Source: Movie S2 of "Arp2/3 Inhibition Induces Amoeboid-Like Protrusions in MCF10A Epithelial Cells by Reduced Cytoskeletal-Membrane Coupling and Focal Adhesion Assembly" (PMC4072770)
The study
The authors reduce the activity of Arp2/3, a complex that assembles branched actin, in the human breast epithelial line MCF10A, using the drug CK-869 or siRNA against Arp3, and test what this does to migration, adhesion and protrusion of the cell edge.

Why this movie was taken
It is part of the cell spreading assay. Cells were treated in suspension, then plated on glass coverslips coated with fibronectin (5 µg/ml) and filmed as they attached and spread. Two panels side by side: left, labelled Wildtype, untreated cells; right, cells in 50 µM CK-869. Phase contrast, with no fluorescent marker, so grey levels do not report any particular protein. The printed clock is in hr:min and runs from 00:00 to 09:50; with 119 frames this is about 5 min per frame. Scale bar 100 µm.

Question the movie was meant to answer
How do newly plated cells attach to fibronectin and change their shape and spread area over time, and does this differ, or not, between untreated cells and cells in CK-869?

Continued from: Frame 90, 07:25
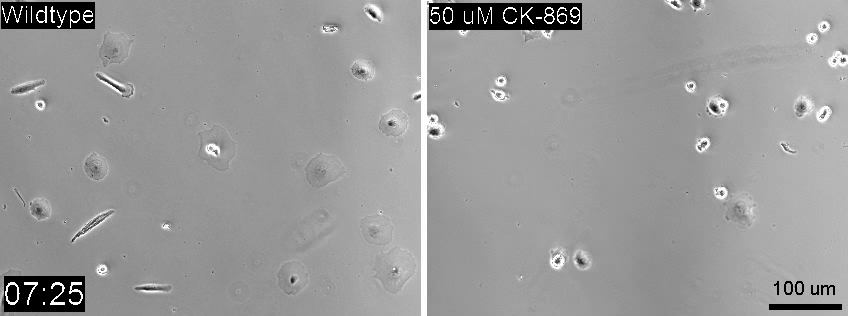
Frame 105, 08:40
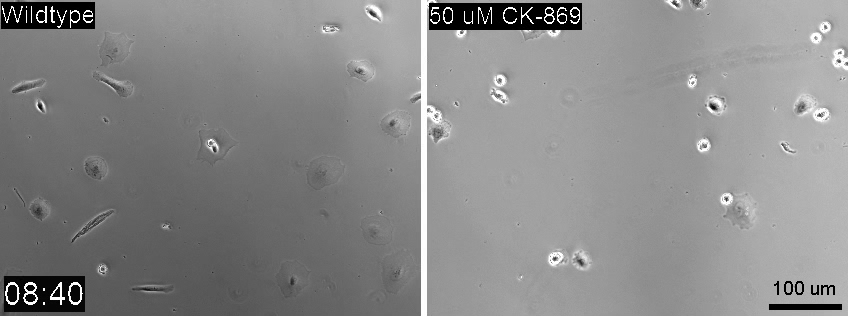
Untreated cells can still start new spreading seven hours into the film. The short rod-like cell at upper left turns the curved rim at its lower end into a fan by about 07:50. By 08:30, under normal light, its body is a low wedge with little halo, as expected if a local lamellipodium gained adhesions and drew the cell body flat. A small round cell nearby elongates into a pointed spindle by 08:15. The central cell instead sharpens its corners and bows its sides inward by 08:40, probably as myosin tension wins between adhesions, while the early left disc stays round.

Among CK-869 cells, the first spreader has lost its lamella. Its round neighbour moves off it from 07:30 and is gone by 07:50, exposing a compact, bright body only about 20 µm wide, so retraction rather than overlap explains the loss; a thin beaded rim returns by 08:40. The cell at the left edge, drawn up at 07:25, flattens again into a ragged body about 30 µm wide by 07:50, so its collapse was reversible. The lower-right spreader and far-right disc persist, but most cells remain round. In the lower pair, the right cell becomes a low, knobbly body about 25 µm wide, and a grey margin still shows beside the left member's round body, consistent with a cell resting on a flatter one.

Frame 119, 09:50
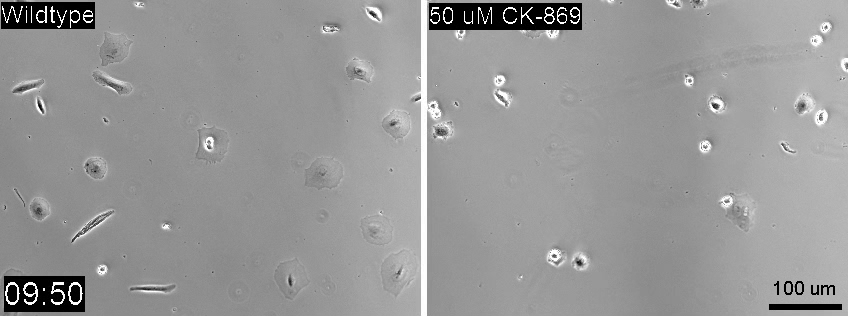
Untreated cells keep exchanging protrusion and contraction around established adhesions. The central cell gives up its sharp right-hand corner and fills the inward curves beside it by 09:05, forming a rounded front. Its left side stays taut, and fine spikes along its lower edge are probably retraction fibres or small bundled-actin protrusions. Its tall two-lobed body persists, while the early left disc changes only slightly at its edge.

CK-869 cells remain split to the end. The lower-right spreader keeps its broad area, and the far-right and left-edge cells stay low, about 30 µm across. The first spreader remains a tall body with only a thin beaded rim. The lower cell of the upper-left pair draws from a knobbly body into a smoother, pointed shape by 09:25, with no broad lamella. In the lower pair the right cell stays low, and the left member's round body again has a flat margin below it, as expected if it rests on a spread cell. Most of the cluster at the far right edge disappears between 09:45 and 09:50, so its hold was probably weak.

Overall, this movie supports infrequent, ragged and sometimes reversible spreading in CK-869 rather than an absolute block or a uniform delay. One untreated cell near the bottom left also stays round, and without washout toxicity cannot be excluded.

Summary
MCF10A cells spread by coupling actin-driven edge protrusion to new integrin adhesions on fibronectin, while myosin tension pulls back. Normally, Arp2/3 builds the branched actin behind a smooth lamellipodium. Most untreated cells started compact. Newcomers became flat discs 15–25 minutes after arrival (00:05–00:20, 00:15–00:40, 01:55–02:10), while others needed over an hour. Discs then became polygons and corners advanced and retracted. Area was not fixed: the 01:55 newcomer grew to about 2,700 µm², whereas two early discs at left shrank from about 2,100 to 1,400 µm². A few cells became rods or stayed round.

Most CK-869 cells stayed tall and knobbly, and several drifted or vanished, suggesting weak anchorage. A minority spread, some of them soon after landing: one at the left edge within about 15 minutes (03:20–03:35), one within about an hour (landed by 03:45, disc by 04:35) and one at lower right within about 40 minutes (05:25–06:05). A far-right cell took about three hours. The 04:35 disc began retracting at 05:15 and was compact by 07:50; the lower-right one kept its area.

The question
The movie answers this partly: shape and spread area clearly differ between panels, but the size and cause of the difference are not established. At 02:20 many untreated cells are broad discs, while no CK-869 cell in clear view has a broad lamella, including those present at 00:00. Later spreading in the drug is infrequent, mostly ragged and not always lasting. It is not simply delayed: some late events belong to late arrivals, which spread at times within the untreated range while older neighbours stayed round. The clearest difference is therefore how many cells start a lamella. At 09:50 most treated cells remain compact. Attachment is less certain: drifting pairs suggest weaker hold, but others stayed put for hours. One field per condition, few cells and staggered arrivals prevent reliable rates, and toxicity or off-target effects remain possible. Arp3-null mouse fibroblasts spread even more than controls, by filopodia (PMC7882613), so the result may depend on cell type or drug.

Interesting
First, some untreated cells reverse from spread to rod-like. The bottom-left cell is low and oval at 02:20 and a thin rod by 06:55. The narrowing is clear; polarised tension between end adhesions is my guess. Filming paxillin and myosin II, then adding blebbistatin, would test it.

Second, why do a few CK-869 cells spread promptly while neighbours never do, and why does one then collapse? The collapse is clear, because the overlapping round cell leaves by 07:50. CK-869 does not inhibit Arp3B-containing complexes (PMC11316031), so variable Arp3B or residual activity could explain the responders; this is a guess. Staining responders for Arp3B and branched-actin markers, and repeating with Arp3 siRNA, would test it.

Third, partially spread CK-869 cells carry beaded margins, which could be blebs stabilised by adhesion or short actin-driven protrusions. Companion movies show similar beaded margins labelled as unstable lamellipodia and blebbing in 50 µM CK-869, and ragged edges that remain when a formin inhibitor is added to 25 µM CK-869, so neither formins nor myosin is an obvious driver, in line with that movie's caption. Imaging every few seconds with membrane and F-actin markers would separate blebs from lamellipodia; washout would test reversibility.

